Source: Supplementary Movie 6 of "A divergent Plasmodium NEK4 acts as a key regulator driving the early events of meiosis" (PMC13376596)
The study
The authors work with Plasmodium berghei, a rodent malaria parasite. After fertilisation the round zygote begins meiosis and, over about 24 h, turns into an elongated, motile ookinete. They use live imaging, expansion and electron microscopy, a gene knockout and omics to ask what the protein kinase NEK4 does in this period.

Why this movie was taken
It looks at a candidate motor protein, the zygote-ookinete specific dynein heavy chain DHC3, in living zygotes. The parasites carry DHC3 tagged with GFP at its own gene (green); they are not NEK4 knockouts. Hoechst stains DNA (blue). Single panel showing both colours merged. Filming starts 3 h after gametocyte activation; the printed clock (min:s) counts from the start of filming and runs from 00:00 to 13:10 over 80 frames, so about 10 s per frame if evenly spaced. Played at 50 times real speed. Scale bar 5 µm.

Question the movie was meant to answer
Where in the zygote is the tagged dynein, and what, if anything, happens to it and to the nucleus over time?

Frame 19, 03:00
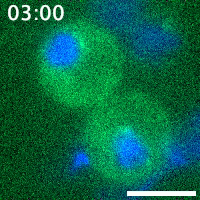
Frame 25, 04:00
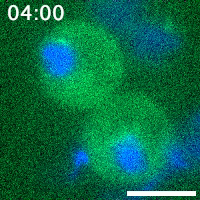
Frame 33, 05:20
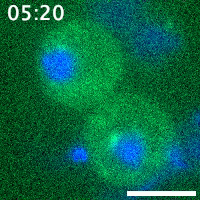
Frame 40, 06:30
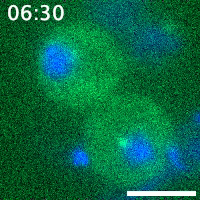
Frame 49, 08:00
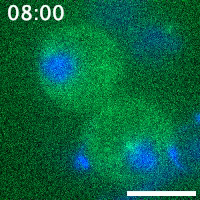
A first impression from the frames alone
The DHC3 focus stands clear of the DNA by about half a micrometre. Seen: near 05:30 the focus is separated from the Hoechst edge by a gap, then sits close again, with a smaller stand-off near 08:50. A site fixed on a round envelope closely filled by chromatin should not show this. Inference: the envelope may be drawn into a DNA-poor beak under tension, the site may sit on a short microtubule tether, or chromatin may have withdrawn locally from the MTOC. The gap would be a visible readout of pulling force.

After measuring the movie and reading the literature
Dynein spot keeps its distance from DNA
In one malaria zygote a spot of tagged dynein lies about half a micrometre outside the visible DNA edge in all 47 frames that could be measured after 04:30, so the gap noticed near 05:30 is not shown to be a special event or a sign of pulling.

What could not be tested comes first. Nothing in this movie marks the nuclear envelope or the MTOC, there is one focal plane, and the interval between colours is unknown. Whether the spot sits on the envelope, on a point drawn out from it, or on a short tether is therefore inference.

What is seen: in the lower zygote the dynein spot lies outside the Hoechst edge in 47 of 47 usable frames (of 53) from frame 28 on, by 0.48 µm on average, or 0.30-0.40 µm if the colours are not unmixed. That is one cell. The upper zygote averages 0.27 µm, and in the other DHC3 movie the spots stay within 0.32 µm, often touching.

The reader described a gap that opens near 05:30 and closes. Seven usable frames in 33-40 average 0.02 µm less than the rest (95% CI -0.08 to 0.06). Frame 34 itself was not usable; its broad spot reads 0.60 µm, inside the range of other frames. A single-frame excursion remains possible. The 08:50 gap is there, at 0.69 µm, and not smaller.

Is it a force readout? The gap does not predict the next nuclear step in either zygote (r=0.07 and 0.11). The nucleus drifted away from the spot over 33-47. The DNA edge facing the spot is unchanged. Against my reading, the gap varies about four times more than simulated noise, and in the lower cell it tends to be wider after the nucleus has moved away (r=-0.28, p=0.056). Tilt, focus or real stretching could do this; the data do not separate them. Hoechst dimming does not explain it (r=0.04). A fixed colour shift could account for the difference between the two cells, but a shared gap of 0.40 µm remains.

The same study contains a clear stand-off: in EB1 Movie 5 the spot runs 1-2 µm ahead of bulk DNA in 13 hand-seeded frames of one zygote. The paper traces it in Fig. 2b and says the nucleus is seemingly pulled. For DHC3 the paper says only nuclear periphery (Supplementary Fig. 5c). DNA-free space at the Plasmodium MTOC and nuclear tails with a microtubule are published.

Verdict: a real, steady offset in one cell, about 60% an ordinary site on the nuclear boundary seen at varying angle; about 15% that pulling contributes. What is left as new is small: a number for DHC3 in one zygote. A 3D movie with envelope, DHC3 and DNA markers and a bead check would decide.

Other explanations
1. Envelope pulled into a DNA-poor point, wholly or for brief moments (about 15%). For: plain in EB1 Movie 5 and the authors write 'seemingly pulled'; excess variation here; frame 34 unresolved. Against: gap unrelated to the next nuclear step toward the focus (lower r=0.07, p=0.62, n=46; upper r=0.11, p=0.41, n=58); over frames 33-47 the nuclear centroid moved right, away from the focus. The previous-step correlation in the lower cell, r=-0.28, p=0.056, is borderline and goes with a gap that is wider after moving away, as drag would give; it also shares centroid error. 10 s sampling could miss fast force.
2. Channel shift between colours (about 12% as a main cause). A fixed shift fitted to both cells is 0.05 µm in x (CI 0.01-0.10) and 0.09 in y (CI spans zero), leaving 0.51 and 0.35 µm. If both cells are forced to share one gap, it is 0.40 µm (CI 0.27-0.48) with a 0.16 µm shift. So a shift could explain the difference between cells, but not the gap. The lower focus covers only about 106-160 degrees, so this is a weak test within that cell. A delay cannot be excluded frame by frame: mean nuclear step is 0.17 µm per 10 s and the channel interval is not stated.
3. Microtubule tail or tether (about 8%). For: nuclear tails of 500 nm or more with one microtubule in ookinete development. Against: none resolved here.
4. Local chromatin withdrawal (about 3%): DNA edge toward the focus unchanged.

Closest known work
Nearest: the source, PMC13376596 (opened): same stage and species, EB1-marked focus ahead of bulk DNA and a drawn-out nucleus (Fig. 2b). Left as new: only a measured 0.48 µm DHC3-to-DNA offset in one zygote.
PMC8473725 (opened, passages): DNA-free intranuclear compartment at the centriolar plaque in P. falciparum blood stages; same idea, other stage and species, no dynein.
PMC12822446 (opened): P. berghei volume EM; straight nuclear tails from 500 nm with one microtubule, attributed to pushing from inside; fixed cells, later stages, no dynein.
PMC4831013 (opened, passages): fission yeast horsetail, SPB leads, nucleus alternates extended and round.
PMC10180636 (abstract only): centriolar plaque with a chromatin-free intranuclear part.
Liu et al. 2024 (P. yoelii DHC3): cited by the source, not found in my search, not read.

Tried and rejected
Event at 33-40: no raised mean, frame 34 excluded by the filter. Gap predicting motion: not found in 2 of 2 zygotes. Local DNA withdrawal: not seen. Colour bleed as sole cause: gap survives. Hoechst dimming, which I first listed as a contributor, is withdrawn for the lower cell (r=0.04). Fixed channel shift: cannot remove the gap, may explain the difference between cells. Unusable: picks before frame 28 in the lower zygote; automatic EB1 tracking after about frame 26, replaced by hand-seeded points.

